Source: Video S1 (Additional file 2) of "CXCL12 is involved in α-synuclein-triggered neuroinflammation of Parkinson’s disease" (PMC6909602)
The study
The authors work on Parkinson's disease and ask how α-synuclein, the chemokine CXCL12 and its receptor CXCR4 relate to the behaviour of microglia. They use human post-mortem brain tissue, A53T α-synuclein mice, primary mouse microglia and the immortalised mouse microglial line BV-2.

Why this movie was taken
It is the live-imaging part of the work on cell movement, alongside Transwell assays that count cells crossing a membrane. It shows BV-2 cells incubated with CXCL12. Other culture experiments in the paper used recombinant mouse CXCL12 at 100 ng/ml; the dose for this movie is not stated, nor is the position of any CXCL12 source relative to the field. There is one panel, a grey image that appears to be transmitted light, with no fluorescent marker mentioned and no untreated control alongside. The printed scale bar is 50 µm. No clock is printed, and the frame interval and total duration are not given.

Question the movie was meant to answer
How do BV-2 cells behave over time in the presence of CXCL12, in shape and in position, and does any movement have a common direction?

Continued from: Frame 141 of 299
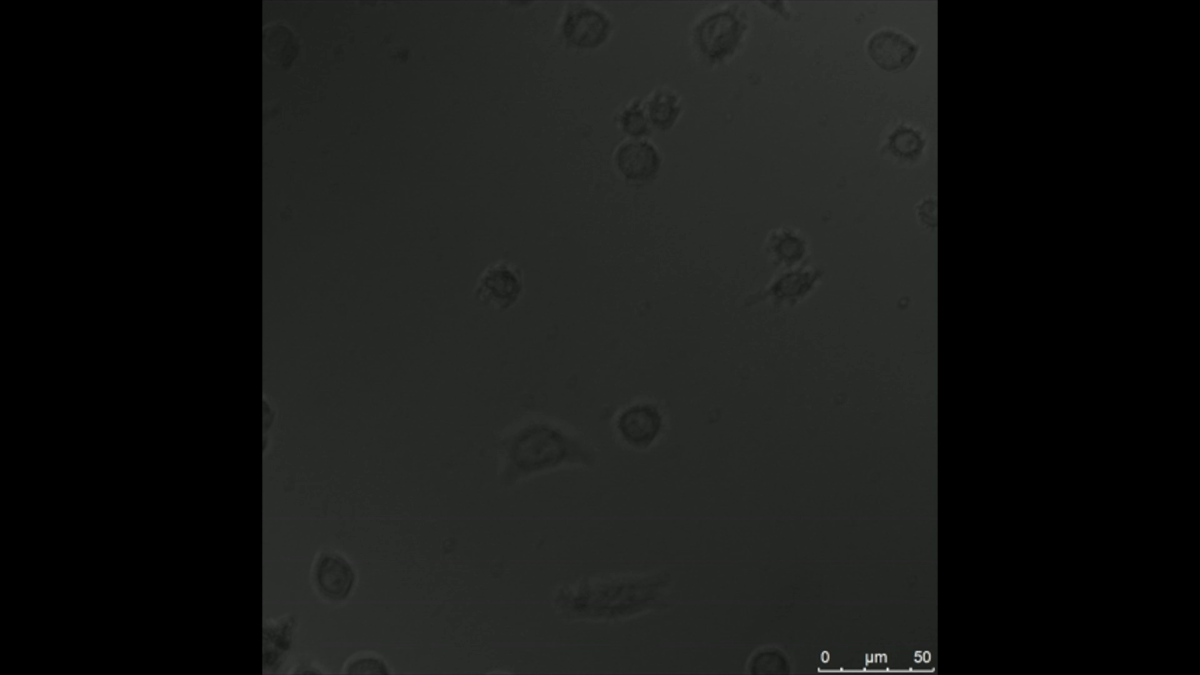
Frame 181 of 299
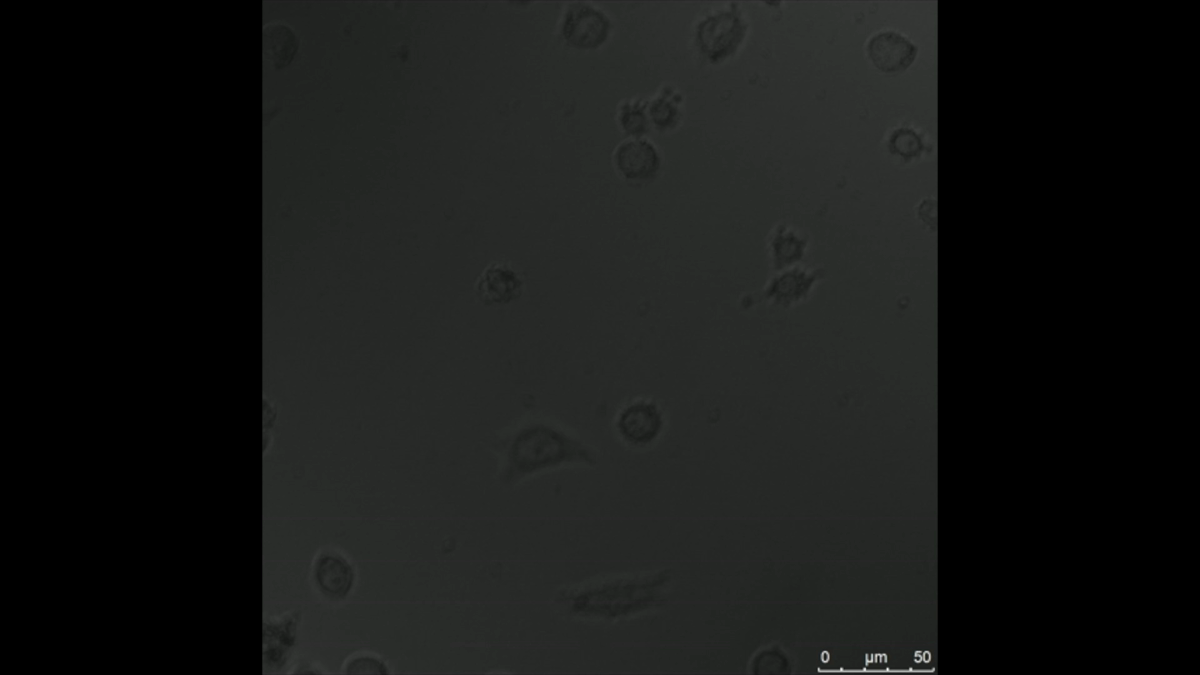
The bipolar cell is again thinning its inward process to the limit of visibility. The strand first gathers into a swelling near its far end, then its shaft fades until a bead about 4 µm across sits roughly 8 µm beyond the cell edge. The bead lies about where the strand's tip was, so the tip probably stayed anchored while cytoplasm drained from the shaft. The same cell left a similar bead near the start and soon rejoined it, so a tether too thin or out of focus to see may remain. The body has moved only about 1 µm, and toward the bead, so this is not a trailing edge left behind by crawling.

The ragged cell at the lower left margin advances a further 2–3 µm, still mainly upward, and remains the only cell making steady progress. The outer paired cell re-extends knobbed projections away from its neighbours, and the small cell above the bipolar cell extends a coarse point away from it. The broad cell's round neighbour roughens from smooth to short-spiked, while the broad cell holds its taper without advancing. Protrusions lack a common heading, and one persistent crawler cannot show chemotaxis toward CXCL12.

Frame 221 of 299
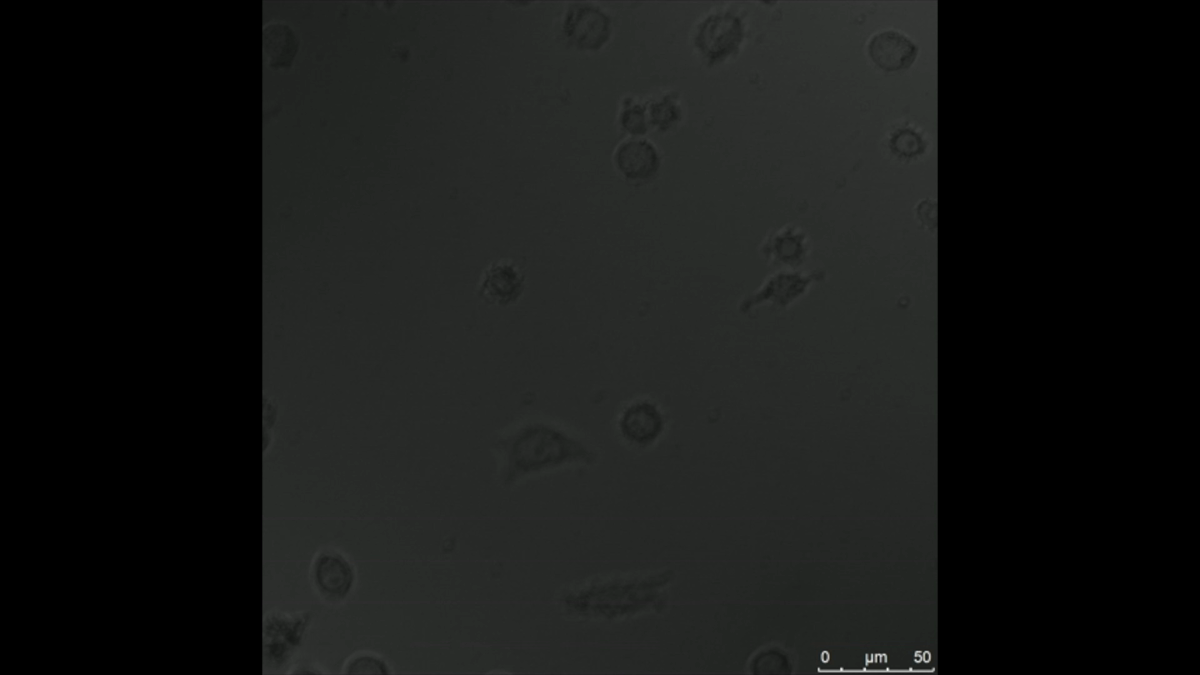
The bipolar cell refills its inward process, joining the apparently isolated bead back to its body. A thin shaft reappears first, then thickens steadily into a continuous taper. The bead was therefore probably still connected by a tether too thin or out of focus to see. Cytoplasm and new actin could be flowing back along it, with the anchored tip serving as a foothold.

The cell's centre shifts roughly 2 µm toward this process, while the opposite end stays put and is drawn into a thin, knobbed extension, so the cell spans nearly 40 µm. This is its clearest polarisation so far, but without rear release it remains stretching, not completed crawling.

Elsewhere, the small cell above becomes rounder with spikes around its margin, and the outer paired cell withdraws its long knobbed projections. A compact cell at the top of the field begins to broaden and lose its dark rim while a similar cell beside it stays unchanged, which fits local spreading and flattening better than a focus shift of the whole field. The ragged cell at the lower left margin advances about 2–3 µm, now partly inward. The two displaced cells head different ways, so there is no shared heading and no evident response to a CXCL12 gradient.

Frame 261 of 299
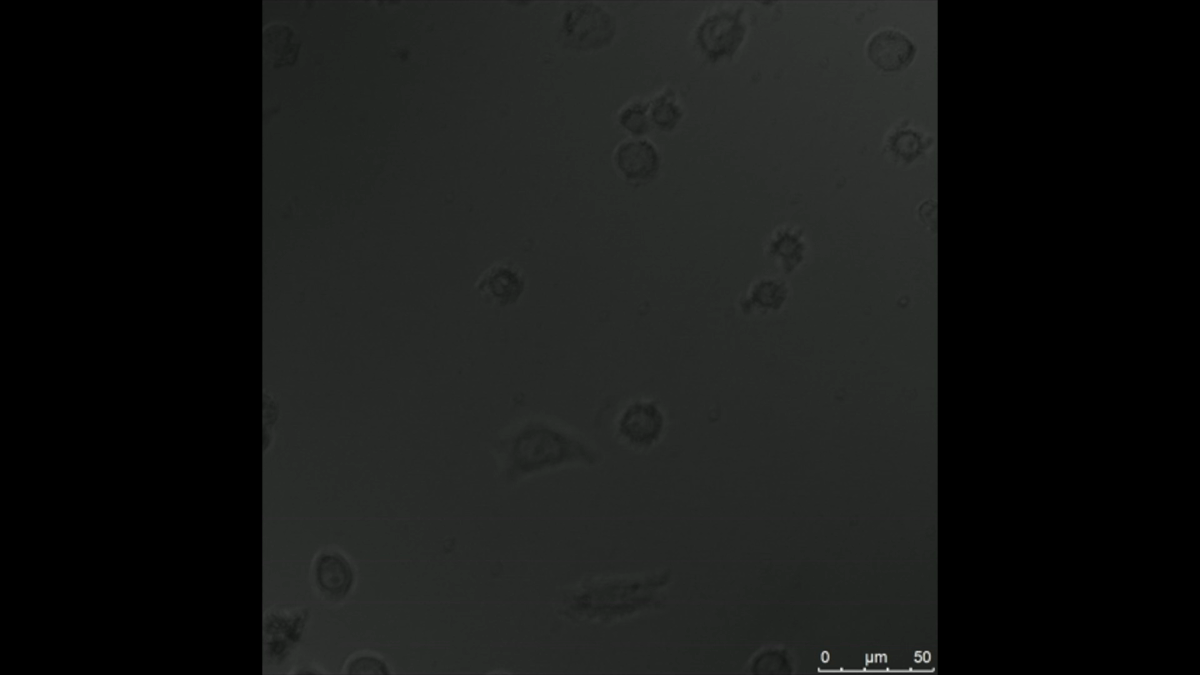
The bipolar cell lets go at one end and pulls itself toward the other, the first rear release seen in this cell. Its outer process is still stretched thin early on, then shortens in a few quick steps and is gone by the end, while the inward tip stays within about 1–2 µm of its place. The cell shrinks from nearly 40 µm long to about 20 µm, and its body moves roughly 8 µm toward that anchor. Myosin contraction probably broke the weaker outer adhesions, making the inward tip the foothold. With no new advance at the tip, it may be lopsided rounding rather than a full crawling cycle.

The cell above then extends a blunt projection toward the vacated space, perhaps because contact is relieved. The isolated fringed cell puts out a thin edge away from the bipolar cell. The cell at the top of the field continues to broaden and pale, probably flattening onto the substrate. The ragged cell at the lower left margin slows to about a micrometre of advance. Most other bodies hold position, so a gradient response remains unsupported.

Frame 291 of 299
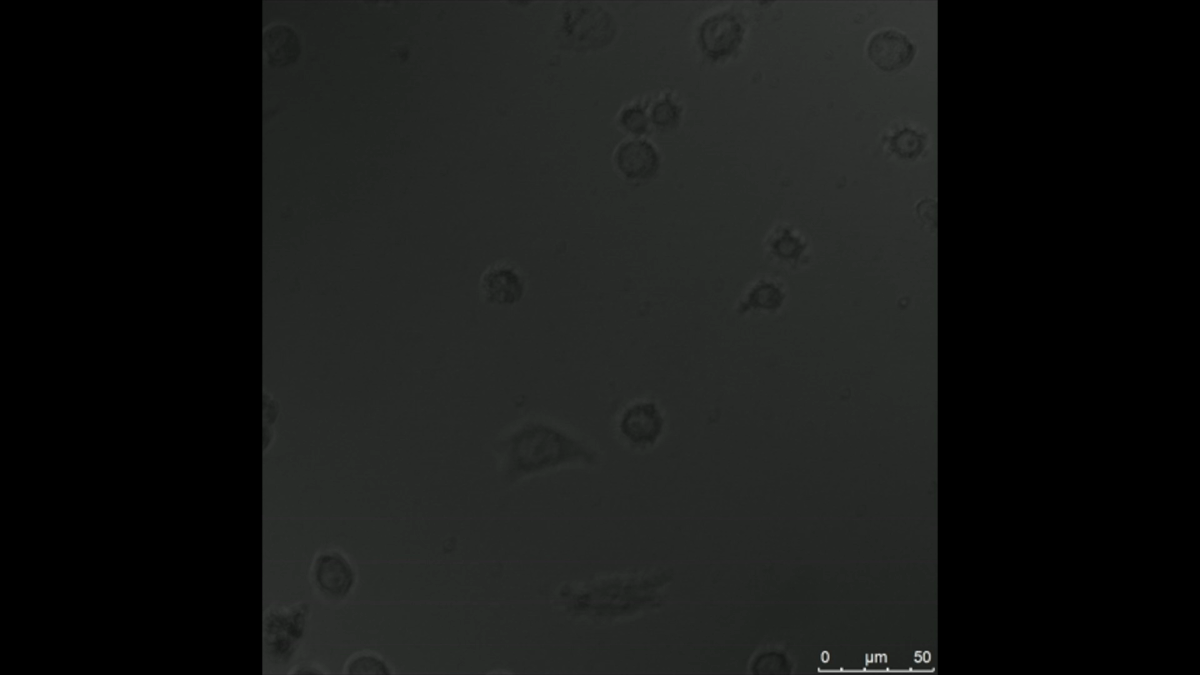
The bipolar cell does not follow its rear release with a clear advance. Its body settles only about 1–1.5 µm further toward the inward process, whose knob changes into a short taper with the tip nearly fixed. This favours contraction onto an existing foothold, the lopsided rounding I suggested, over a completed crawling cycle.

The cell above quickly withdraws the blunt projection it had sent toward the vacated space and puts out a point on a different side, which is already fading by the end; its body stays within about half a micrometre. My contact-relief idea therefore gains no support: the opened space did not hold its protrusion. The isolated fringed cell draws in its thin edge more gradually and ends compact, and the cell at the top of the field stays broad and pale.

The ragged cell at the lower left margin moves on by nearly 2 µm, bringing it about 15 µm from its starting place. Most protrusions elsewhere probably fail because adhesions do not stabilise them. Near the end, edges are active and one cell has crawled persistently, but net travel is otherwise small and uncoordinated. That gives no visible evidence of chemotaxis, and without a control or known interval CXCL12 could still affect motility undetected.

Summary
BV-2 cells move by building actin protrusions, anchoring them and contracting the rear; in other leukocytes, CXCL12–CXCR4 signalling can bias this cycle. Here most cells extend and withdraw protrusions throughout but barely travel, probably because few protrusions gain lasting adhesion. The exception is a ragged cell at the lower left margin, which crawls in the same general direction from the start and ends about 15 µm away, mostly upward along that margin and slightly inward. The bipolar cell instead competes with itself for most of the movie. Its inward process lengthens by frame 141 and looks like an isolated bead at 181; by 221 it is refilled, and by 261 the cell has released its opposite end and contracted inward about 8 µm. By 291 its body lies about 12 µm from its starting place, less than one cell diameter, so the process served as a foothold. A compact cell near the top also broadens and flattens late in the movie. Each recorded image is held for about ten frames, so the file carries only some thirty time points; real time is unknown and no speeds follow.

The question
The movie answers this partly. In shape, the cells remain active, mostly with short, changing spikes; a few are bipolar or spread (frames 1, 12, 61, 181, 291). In position, most bodies end within about 2 µm of where they began, while two cells move about 12 and 15 µm, one in a late contraction and one by steady crawling. Those two head roughly 135° apart: the bipolar cell toward the field centre and downward, the edge cell upward (compare 1, 61, 181 and 291). I see no common direction, but two movers in a small field cannot exclude a weak bias. With no control, known source or time scale, the movie cannot show whether CXCL12 raised motility or whether the cells sensed a gradient.

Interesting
First, the bipolar cell's bead seemed detached at 181 but was rejoined by 221, and a similar bead near frame 12 was rejoined within one or two recorded images. A thin tether may keep a distant adhesion usable as a later foothold. I am fairly confident of the rejoining, less of the mechanism. Membrane and paxillin labels, with laser cutting of the tether, would test it.

Second, the cell near the top is compact for the first half, slightly larger by 181 and broad and faint-edged from about 240. It may have strengthened its adhesion and spread; whole-field defocus is unlikely because the similar cell beside it stays sharp, but this cell alone could have shifted in height. Confidence is moderate. Z-stacks or interference reflection imaging, with and without CXCL12 and the CXCR4 blocker AMD3100, would separate these.

Third, cells in the same dish behave differently: the edge cell crawls persistently, the bipolar cell relocates in one contraction, and the broad cell keeps its taper without advancing. Adhesion or CXCR4 levels could differ between cells, but this is a guess. Tracking many cells, then staining the same ones for CXCR4 and paxillin, would test it.

